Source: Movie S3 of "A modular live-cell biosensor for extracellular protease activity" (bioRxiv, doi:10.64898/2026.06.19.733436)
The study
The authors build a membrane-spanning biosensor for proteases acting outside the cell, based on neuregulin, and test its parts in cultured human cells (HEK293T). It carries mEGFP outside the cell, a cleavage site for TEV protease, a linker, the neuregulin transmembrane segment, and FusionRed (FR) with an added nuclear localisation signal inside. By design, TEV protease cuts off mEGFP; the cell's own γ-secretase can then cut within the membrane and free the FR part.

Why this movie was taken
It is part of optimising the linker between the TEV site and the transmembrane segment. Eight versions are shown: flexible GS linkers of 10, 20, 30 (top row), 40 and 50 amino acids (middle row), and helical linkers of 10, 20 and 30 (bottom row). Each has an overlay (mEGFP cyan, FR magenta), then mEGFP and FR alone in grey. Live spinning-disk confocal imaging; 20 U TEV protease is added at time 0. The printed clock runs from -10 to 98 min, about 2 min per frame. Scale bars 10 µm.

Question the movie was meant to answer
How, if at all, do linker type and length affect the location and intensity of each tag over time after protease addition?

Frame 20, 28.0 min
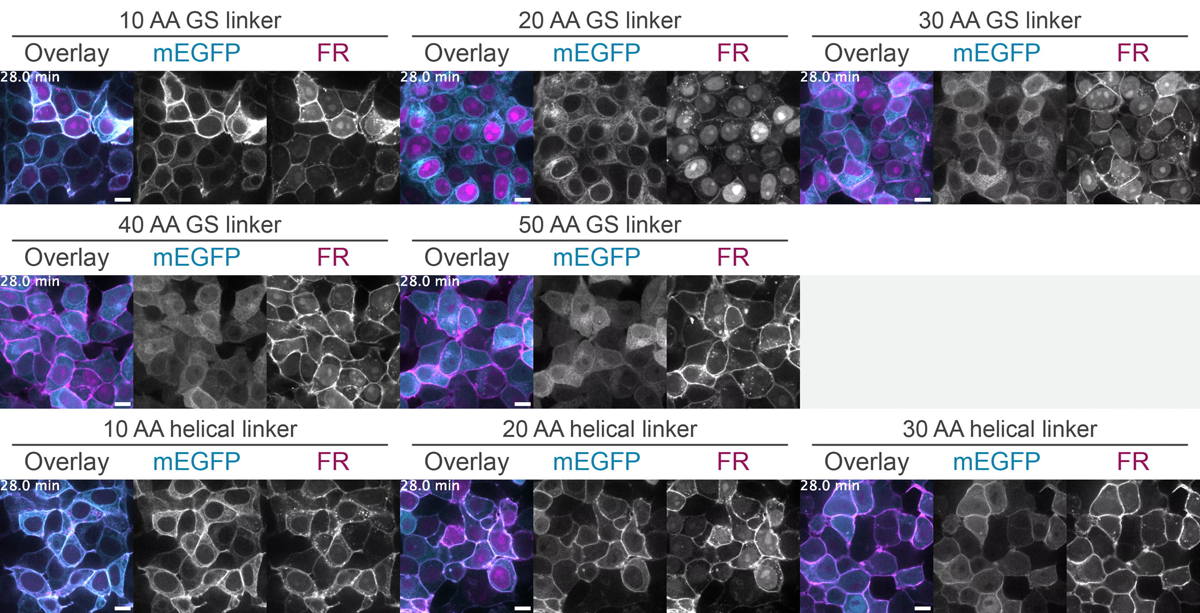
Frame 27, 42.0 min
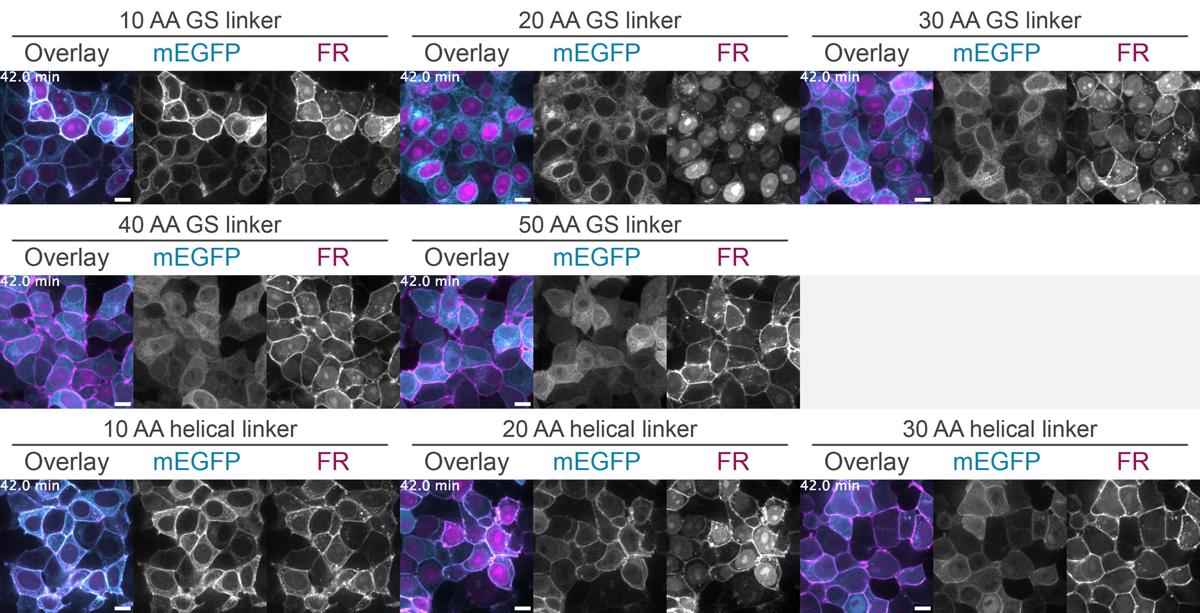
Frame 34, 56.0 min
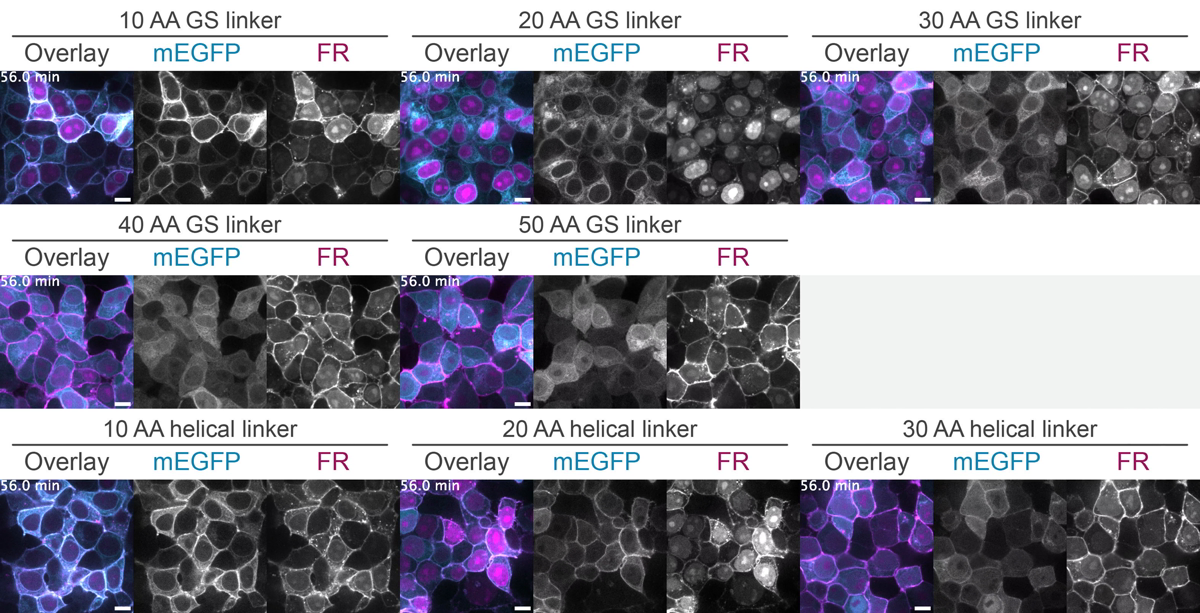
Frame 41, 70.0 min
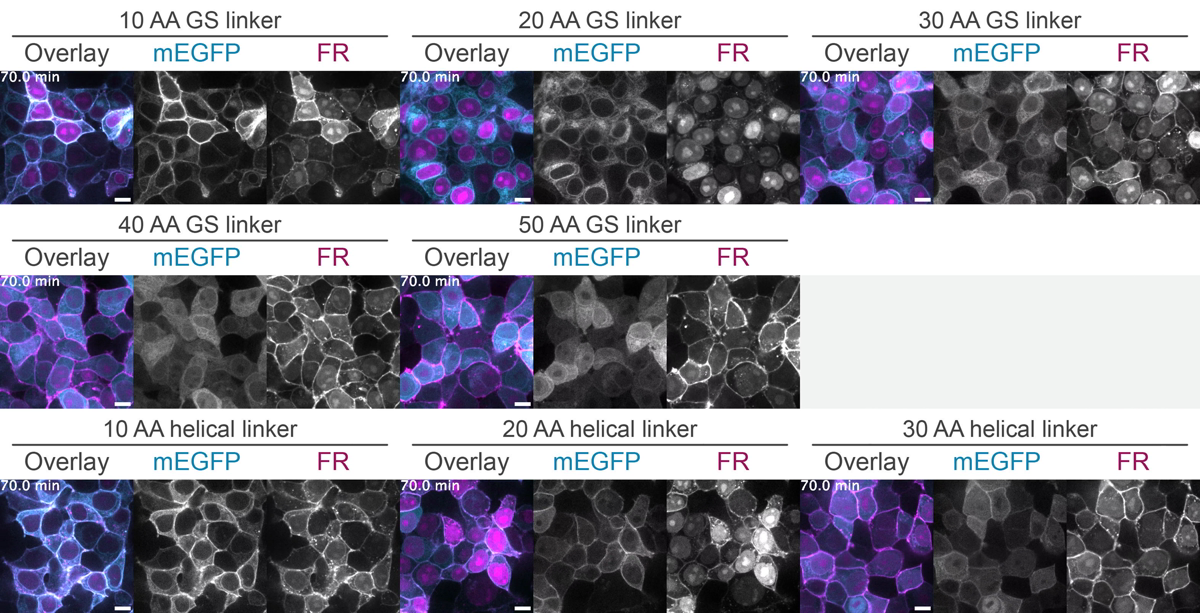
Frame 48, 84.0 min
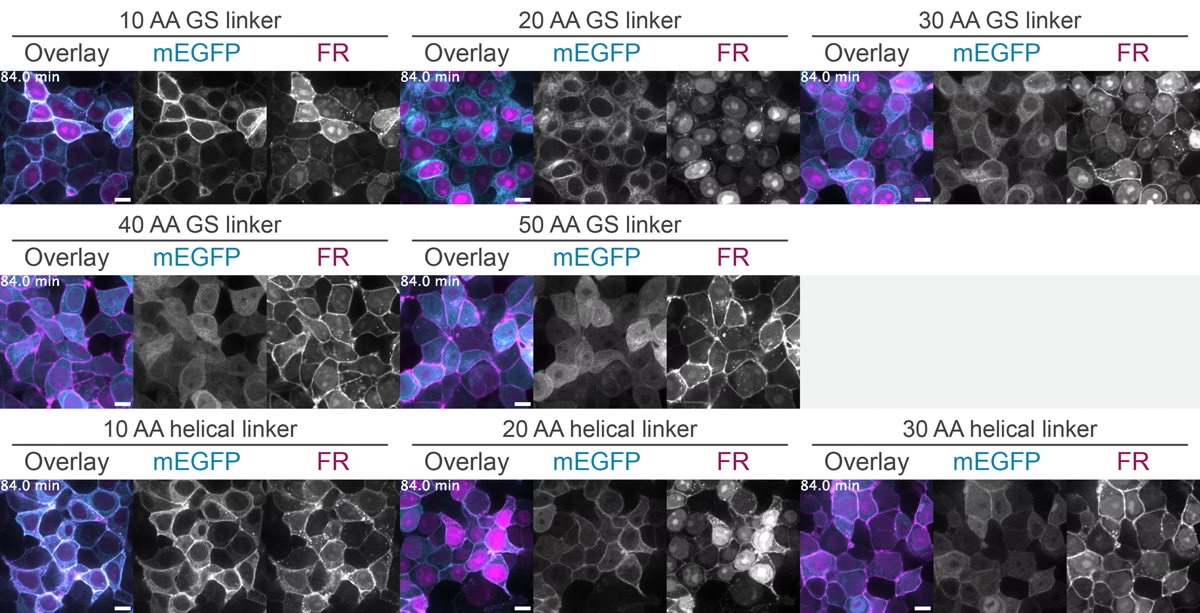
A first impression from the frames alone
Shedding and FR release are separated by tens of minutes with the 30 AA helical linker. Seen: border mEGFP is mostly lost by about 28 min, yet nuclear FR climbs mainly afterwards, from about 42 min, with strong FR borders. A constant slow rate should be fastest when the stub pool is largest, soon after shedding, so a real lag would imply an intermediate step. Inference: the helix may need trimming by another protease, or the stub may need to traffic to endosomes where γ-secretase also acts. Low early nuclear signal near the detection limit could make a steady slow rise look delayed.

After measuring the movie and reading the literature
Slow nuclear release, no common long pause
With the 30-residue helical linker the outer tag is mostly lost within about half an hour and the inner tag reaches the nucleus slowly over the rest of the movie; in 9 of 10 tracked cells the best fit needs no 20-30 minute wait (one cell does), although 3 of 10 cells do start later than a simple constant rate predicts.

In the sensor with a 30-residue helical linker, TEV protease should cut off the outer mEGFP, and γ-secretase should then free the inner FusionRed for the nucleus. The first reader saw mEGFP gone by about 28 min but nuclear FusionRed climbing mainly after 42 min, and suggested an extra step. The tests that would decide this (γ-secretase, dynamin and metalloprotease inhibitors on this construct) do not exist in the movies I opened, so mechanism is untested; I could test timing only.

The first half holds. Border mEGFP falls with a time constant of about 13-17 min and most of the loss is over by 28 min, while FusionRed stays strong at the borders.

A long shared pause does not hold. I followed ten cells by hand. FusionRed at the cell centre already rises between 10 and 28 min in 9 of 10, at a mean 0.51 grey levels per minute, then 0.71 and 0.70. By 42 min two fifths of the rise has happened. A constant-rate second step predicts an early slope 0.68-0.76 of the later one; I measured 0.73. Fitting each cell, no lag beats a 28-min lag in 9 of 10.

Some results go the other way. Three of ten cells fit a real extra lag: E 25 min, B and C 13 min each. Three others are too noisy to exclude 20 min. Pooled fits give from none up to 16 min depending on background, start time and shedding constant; none reaches 20. Contrast between nucleus and cytosol, which the eye uses, is clearly up in 2 of 6 cells by 24-30 min and 5 of 6 by 32-40 min. That probably explains the late look; its fit prefers a short lag, 5 min, but allows up to 21. Early interior signal may be partly cytosolic. In the γ-secretase inhibitor panels interior FusionRed is flat at 28 min, against a doubling without inhibitor.

The simplest account is slow, steady release from the shed pool, with a short or minority lag still possible (about 25%). Slow γ-secretase is an inference; slow trimming or traffic could set the same rate. Limits: one field, display-scaled pixels, no usable data before 8 min.

The paper already reports the biology as an endpoint (Fig. S3c) and proposes restricted γ-secretase access; slow γ-secretase kinetics are established. What is left as new is a rough time course. I score it low.

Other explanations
1. A lag of 20 min or more shared by the cells, from an added step. For: 1 of 10 cells (E); only 2 of 6 show clear nuclear contrast by 24-30 min. Against: lag 0 beats lag 28 in 9 of 10; no pooled variant reaches 20 min. About 5%. 
2. A short lag (5-15 min), or a lag in a minority of cells. For: B, C and E (3 of 10); some pooled variants (up to 16 min) and the contrast interval allow it. Against: A, F, H and the base pooled fit need none. About 25%. Nuclear import, slow-start shedding in deep contacts or ROI drift would give it without a new protease or endosomes. 
3. A slow extra step without a lag (trimming or endocytosis setting the constant rate). Timing cannot exclude it; a variant of the best explanation with no positive evidence. 
4. Cytosolic or out-of-focus FR read as nuclear early. For: contrast clears in 2 of 6 cells by 24-30 min while whole-interior FR rises in 9 of 10. Against: interior mEGFP falls meanwhile in most cells, inhibitor panels are flat at 28 min. May contribute to the earliest slope. 
5. Bleaching, gain or repeated frames: no repeated frames, black level stable, few saturated pixels. Rejected.

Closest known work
Nearest: source preprint 10.64898/2026.06.19.733436 (opened). Same construct and same split between good shedding and poor release, as an endpoint; left as new is only the rough time course, in one field. 
PMC13507816 (opened, passages), γ-secretase review: markedly slow cleavage kinetics, juxtamembrane regions must permit cleavage, and short natural ectodomains allow direct cleavage; no helical linker or live test in the passages read. 
PMC5789831 (opened, one passage), APLP1: discusses the short-ectodomain rule and an exception; different substrate. 
PMC1208872 (search abstract only): dynamin mutant and APP processing, relevant to the endosome idea; different substrate.

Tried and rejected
Automatic watershed tracking merged and lost cells; replaced by hand-placed keyframes. The ring-subtracted mEGFP mean was unstable and not used. The first lag fit, tied to the pre-addition baseline, ran to its -20 min limit because of a step left at protease addition, and its threshold onsets (8 of 10 cells by 14 min) are inflated by the same step, so they are not used as evidence; refitted with a free baseline. Cell D is unreliable before about 24 min and left out of the contrast fit. The panel-wide opening measure drifts in PBS and is supporting evidence only.

